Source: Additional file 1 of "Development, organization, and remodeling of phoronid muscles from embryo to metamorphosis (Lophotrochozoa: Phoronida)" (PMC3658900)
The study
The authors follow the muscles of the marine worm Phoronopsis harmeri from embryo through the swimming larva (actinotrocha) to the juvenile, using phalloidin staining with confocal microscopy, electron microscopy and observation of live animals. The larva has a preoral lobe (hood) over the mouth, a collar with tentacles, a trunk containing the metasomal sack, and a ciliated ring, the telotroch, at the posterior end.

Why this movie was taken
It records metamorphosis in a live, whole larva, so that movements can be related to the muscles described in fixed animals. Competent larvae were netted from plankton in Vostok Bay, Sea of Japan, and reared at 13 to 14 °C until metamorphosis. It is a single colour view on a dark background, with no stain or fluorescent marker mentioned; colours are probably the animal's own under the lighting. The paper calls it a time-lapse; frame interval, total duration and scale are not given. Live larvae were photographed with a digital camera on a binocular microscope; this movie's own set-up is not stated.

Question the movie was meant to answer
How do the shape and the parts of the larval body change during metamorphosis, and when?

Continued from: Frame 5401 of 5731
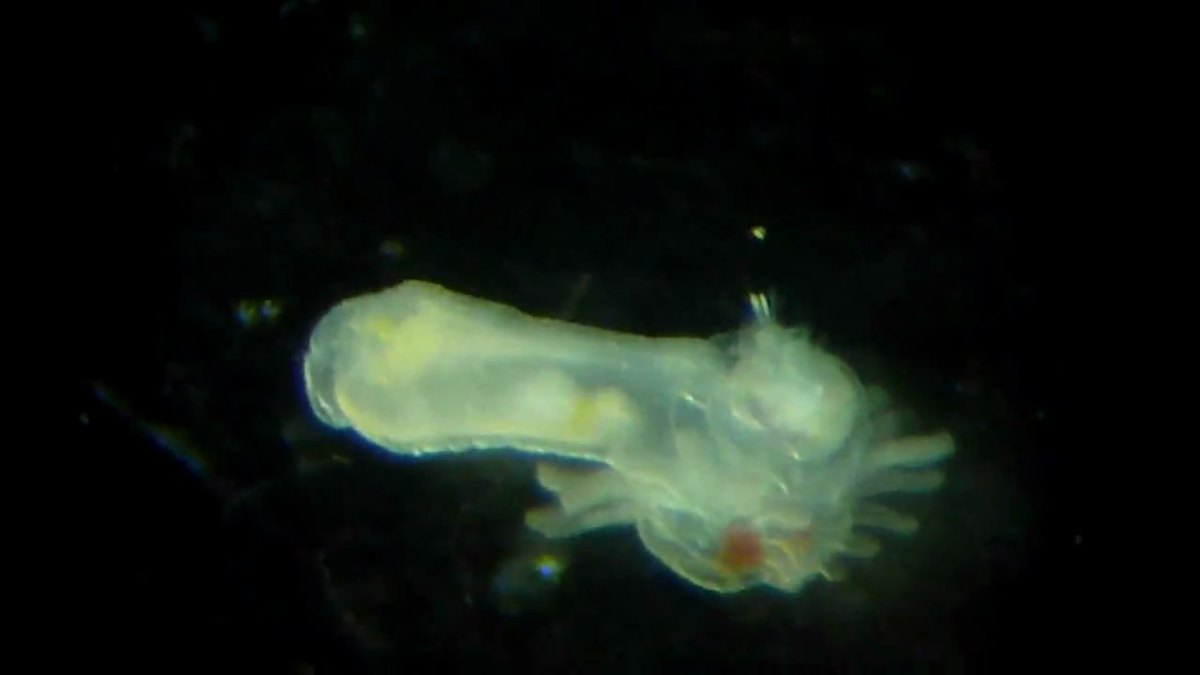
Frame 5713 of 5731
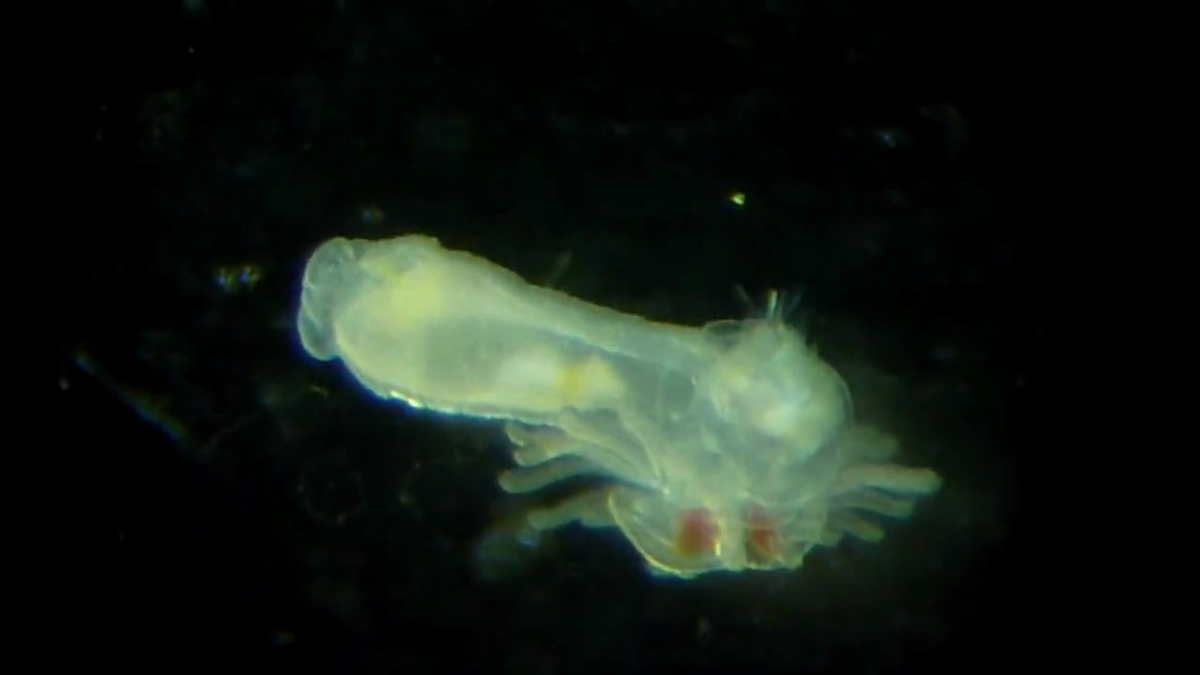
The metasomal sack lets go of the weak squeeze noted before, then makes a stronger one that pinches its tip into a knob. The tip rounds out early. From about mid-interval a groove forms where the opaque contents end, and the translucent cap beyond it narrows, then spreads into a wrinkled, mushroom-like end. A ring of circular muscle is probably tightening there and trapping fluid in the cap. The end of the sack is the ampulla in this species and keeps changing diameter (PMC4618516), so the knob is probably that ampulla at work, although this particular shape may be temporary.

Both yellowish patches stay behind the groove and draw only slightly closer together, so gut does not enter the knob.

The second red mass reappears and ends nearly as large as the first, strongly supporting paired blood masses that overlap in some views. More tentacles show beside the sack's base as the animal rolls. With the movie almost over, hood, tentacles and telotroch cilia persist: eversion and probable gut displacement have preceded any clear loss of these larval organs.

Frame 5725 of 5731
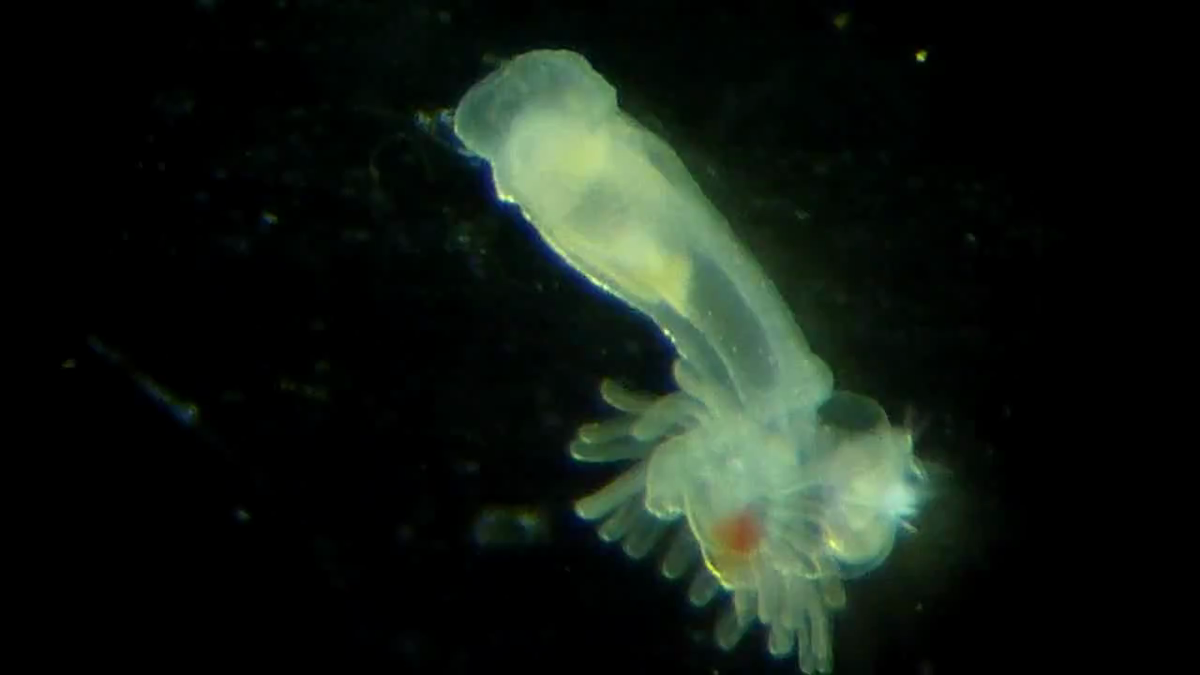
The metasomal sack keeps its pinched end but fills it with fluid, making the wrinkled knob a fuller, smoother translucent cap. The groove behind it persists, so a muscle ring is probably still tightened there, though not tightly enough to seal the cap off. Overall sack length barely changes.

The yellowish patches, probably stomach and neighbouring gut, now lie closer together, leaving a longer clear space toward the collar. The nearer patch tapers into a thin strand that crosses this space to the collar, while a paler band along the opposite wall reaches the base of the old trunk, which carries the telotroch and anus. These may be the two limbs of the U, the clearest such view so far, although the band could also be thickened body wall. The gut may have shifted deeper, but rolling could also shorten the spacing.

The animal changes pose and heading all at once and then holds still, probably across a break in the recording, so the speed and order of these changes cannot be read. The new view separates the old trunk, still tufted with telotroch cilia, from the collar and fans out many tentacles. The hood looks smaller and only one red mass shows; turning explains both as well as loss would. The movie thus nears its end with the new trunk everted and larval organs still present.

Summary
The actinotrocha carries its future trunk folded inside it as the metasomal sack, and metamorphosis turns this sack out. Fluid pressure from trunk contraction, plus the sack's own muscles, probably drives this; neither force was measured here. Real time is unknown, so I give frames; in this species eversion takes about 5 minutes (PMC4618516).

By 421 the larval trunk had shortened to a barrel. Between 433 and 841 a side lobe, probably the sack, emerged; by 1237 it was a taut dome with a fluid-like cap. It then lengthened and shortened in turn, with a marked lengthening and thinning at 2569–2749. Yellowish tissue, probably stomach, entered it by 3133, while the old trunk looked emptied (3265) and became a side pouch (3985). An arched mass at 3985 suggested a gut bend. From 4249 to the end, repeated squeezes reshaped the sack, and gut probably shifted deeper (5353). At 5725 the sack was the main body axis, with tentacles and tufted old trunk still attached.

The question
The movie answers this partly. It shows the order of early changes: trunk shortening (421), sack emergence (841), elongation in pulses (1837–2749), probable gut entry (3133), and reduction of the larval trunk to a side pouch (3985). Frames 1, 1237, 3133, 4609 and 5725 show the sequence best.

Eversion clearly preceded any visible loss of tentacles or telotroch; the hood persisted too, though its final state is unclear. This fits fixed animals of the species, in which the hood is consumed about 10 minutes after onset (PMC4618516). The U-shaped gut is supported, best at 3985 and 5725, but not traced, and mouth and anus were never seen. Rolling and a probable recording break between 5713 and 5725 limit measurements. Absolute timing, muscle identity, later organ loss and the finished juvenile are not shown.

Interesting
The everted sack squeezes and relaxes repeatedly (bulb at 4249, relaxed at 4393, knob at 5713). Its end is the ampulla, whose changing diameter is thought to let the juvenile dig (PMC4618516). The squeezes here could be early digging movements, or could pump fluid and gut outward. I am confident of the shape changes, less of their purpose. Test: side-view imaging with tracked fluid particles, with and without sediment, then with a muscle relaxant.

Gut seems to trail the sack: a clear cap precedes the yellowish tissue, which moves deeper with little lasting elongation. Fluid may evert the sack first, with the ventral mesentery, which ties gut to sack (PMC4618516), then pulling the gut in. The white dense core seen behind the cap at 1837–2749 could be gut or sack not yet turned out. Moderate confidence, since rolling shifts positions. Test: feed larvae fluorescent particles and image gut and sack in three dimensions.

Two red masses stay near the collar, with no red visible in the sack. They are probably the paired blood masses of competent larvae (PMC3924620); their red cells are later released into the juvenile's vessels (PMC4618516), so this movie probably ends before that. I am fairly sure of this. Test: longer imaging of masses and vessels through organ loss.

